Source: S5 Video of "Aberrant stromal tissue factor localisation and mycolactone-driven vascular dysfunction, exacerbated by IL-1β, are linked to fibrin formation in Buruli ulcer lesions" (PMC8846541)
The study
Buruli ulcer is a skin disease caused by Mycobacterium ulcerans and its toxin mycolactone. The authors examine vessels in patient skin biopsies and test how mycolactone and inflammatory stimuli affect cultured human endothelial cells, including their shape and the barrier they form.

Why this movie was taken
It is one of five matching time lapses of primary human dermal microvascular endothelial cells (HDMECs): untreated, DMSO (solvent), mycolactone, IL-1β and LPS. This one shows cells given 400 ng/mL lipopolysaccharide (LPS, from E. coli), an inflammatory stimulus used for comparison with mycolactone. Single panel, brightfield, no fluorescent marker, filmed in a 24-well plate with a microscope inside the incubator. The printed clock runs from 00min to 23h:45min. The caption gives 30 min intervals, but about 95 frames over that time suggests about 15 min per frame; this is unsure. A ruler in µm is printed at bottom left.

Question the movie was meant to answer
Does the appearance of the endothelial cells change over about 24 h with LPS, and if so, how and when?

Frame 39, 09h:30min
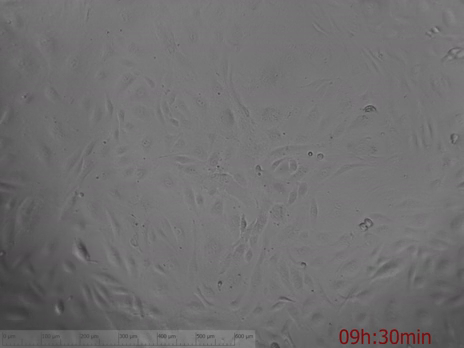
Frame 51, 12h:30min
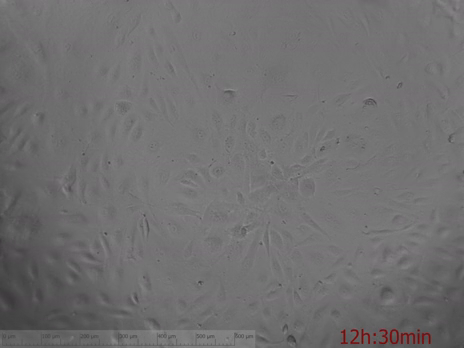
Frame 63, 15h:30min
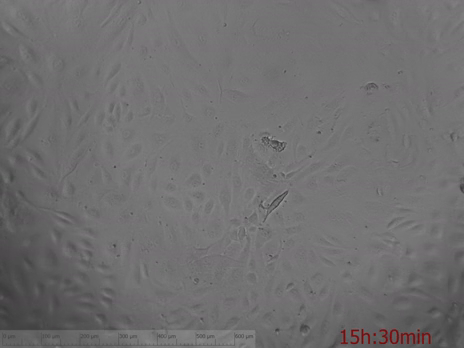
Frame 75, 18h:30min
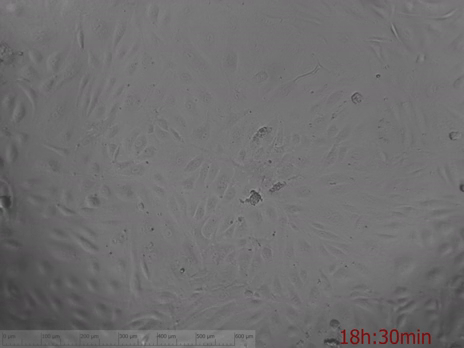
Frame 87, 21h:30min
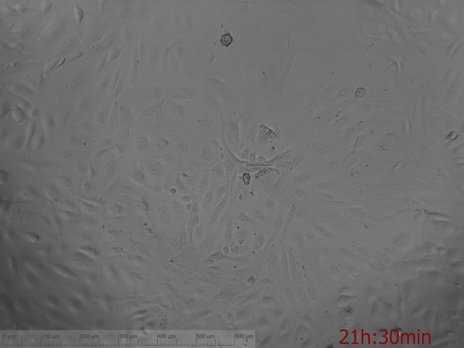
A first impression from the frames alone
A star-like (aster) arrangement of cells forms hours before deaths concentrate at its core. Seen: central cells line up, fan out from a hub by about 11 h to 12 h 30 min, and the first hub cells collapse at 15 h, with more at 18 h 15 min and 22 h. Flat cells farther out mostly survive. Known: in other confluent layers, orientation defects concentrate stress and have been linked to cell death or extrusion. Inference: the hub may act as an aster-like defect whose convergent tension or crowding selects which cells die. Radial optical blur toward the field edges could exaggerate the radial pattern, but the core is in focus.

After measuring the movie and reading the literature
Star pattern and clustered deaths, link not shown
In one LPS-treated dish of skin blood-vessel cells, the cells briefly fan out like a star near a spot where several cells later die, but deaths also occur, and in one control dish cluster, away from any star, so nothing here shows that the star picks which cells die.

What cannot be decided comes first. There is one LPS field, cell density was not matched, and no force or death reporter exists, so cause is untested.

Seen: elongated cells fan out around a central spot. The alignment index rises from at most 0.16 to 0.28, peaking around frames 46-52 (11-13 h), and at a fixed point is gone by frame 64; allowing the centre to move, it fades more slowly and partly returns late. The field winds once on wide loops around one centre but not on tight ones, so this is a loose star. Focus and stage motion do not explain it.

Four of five abrupt collapses after frame 58 lie within about 150 um of the star centre, and five of seven losses overall. The small p values are optimistic, since the centre was picked knowing the outcome and neighbouring deaths are not independent.

The selection idea fails its available tests. Deaths in DMSO cluster as tightly (four events, p=0.001; p=0.011 if two are one body), 95-168 px from the DMSO star. Untreated deaths do not cluster significantly (p=0.063). Across three movies only 5 of 15 deaths were at sites with above-median radial order beforehand. DMSO and mycolactone reach the same peak alignment. Inward drift at the hub is a few micrometres per three hours. One hub cell was already shrinking at frames 35-36, before the star.

Some measurements go the other way. Three of the four late hub deaths were at above-median radial sites (mean percentile 0.65, p=0.16). The LPS star lasts longer than the DMSO or untreated best (0.239 against 0.209 and 0.155). And a cell is drawn into a strand across the hub, then breaks into rounded bodies at frame 89 (one event).

The most economical reading is that a star of ordinary strength shared a neighbourhood with an ordinary local group of deaths. Whether the early shrunken cell helped organise either is open.

The paper does not mention the star. Fig 5D shows the final LPS cluster uncommented, Fig 6A shows no star in its small LPS field, and S3 Fig reports about 95% live HUVECs with LPS. The nearest paper opened is a model linking orientation defects to extrusion; what is left as new is one unproven endothelial example.

Side result: S4 Video (IL-1beta) is the same recording as S3 Video (mycolactone), apart from compression, although Fig 5D shows different fields. The deposited IL-1beta movie should not be used as a comparison.

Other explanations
1. Star selects the dying cells by tension or crowding: about 10%. For: 4 of 5 late deaths near it; 3 of 4 hub deaths above median; wide-loop winding +1; a cell is drawn into a strand across the hub at f80-88 and breaks into rounded bodies at f89 (1 event). Against: 3-of-4 is not significant (p=0.16); 5 of 15 overall; DMSO star without core deaths; little convergence.
2. Early shrunken hub cell organises the star and later losses: about 15%. For: it comes first. Against: 1 event, and the fan centre lies about 35-40 px from it; untested.
3. Focus bias, deaths best seen in the sharp zone: about 5% as whole explanation. It may inflate clustering, since random sites covered the whole field; yet f27 and f86 deaths away from the hub were detected.
4. LPS-specific effect on star or deaths: about 5%. For: most persistent star outside mycolactone. Against: one field per condition; 7 losses against 4 and 4 catalogued with differing crop quality is not evidence.

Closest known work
PMC10112887 (opened), nearest: phase-field model in which cell extrusion correlates with +1/2 and -1/2 orientation defects and fivefold disclinations; it cites Saw et al. 2017 for the same in epithelia. Same: orientation defects and cell loss. Differs: model, half-integer defects, many events. Left as new here: only one endothelial example of a loose star with nearby deaths, link unproven.
PMC13594122 (opened): myoblast fusion gathers near +1/2 defects without density change; different fate.
PMC5439518 (Saw et al., id from memory; tried, unavailable); known only through the two papers above.
PMC11925399 (abstract only): star-shaped defects in Hydra focus strain and rupture.
PMC8933335 (abstract only): LPS for 24 h raises apoptosis in human lung microvascular endothelium; no spatial pattern given.
PMC7349681 (abstract only): extrusion review covering endothelia.
No search result (8 searches) described stars preceding endothelial death.

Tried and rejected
Stage or blur artefact: rejected (in focus, transient). Star unique to LPS: rejected on peak value, though persistence exceeds controls. Clean +1 defect: not established. Radial order predicts death: 5 of 15, not seen; hub-only subset 3 of 4, p=0.16. Death clustering peculiar to the star: rejected by DMSO, not by untreated. Inflow: weak, controls since completed over f26-61; a check returned nothing. Not done: density matching, focus-matched random sites, blind death scoring. DMSO deaths came from small crops and may include debris or one body counted twice.

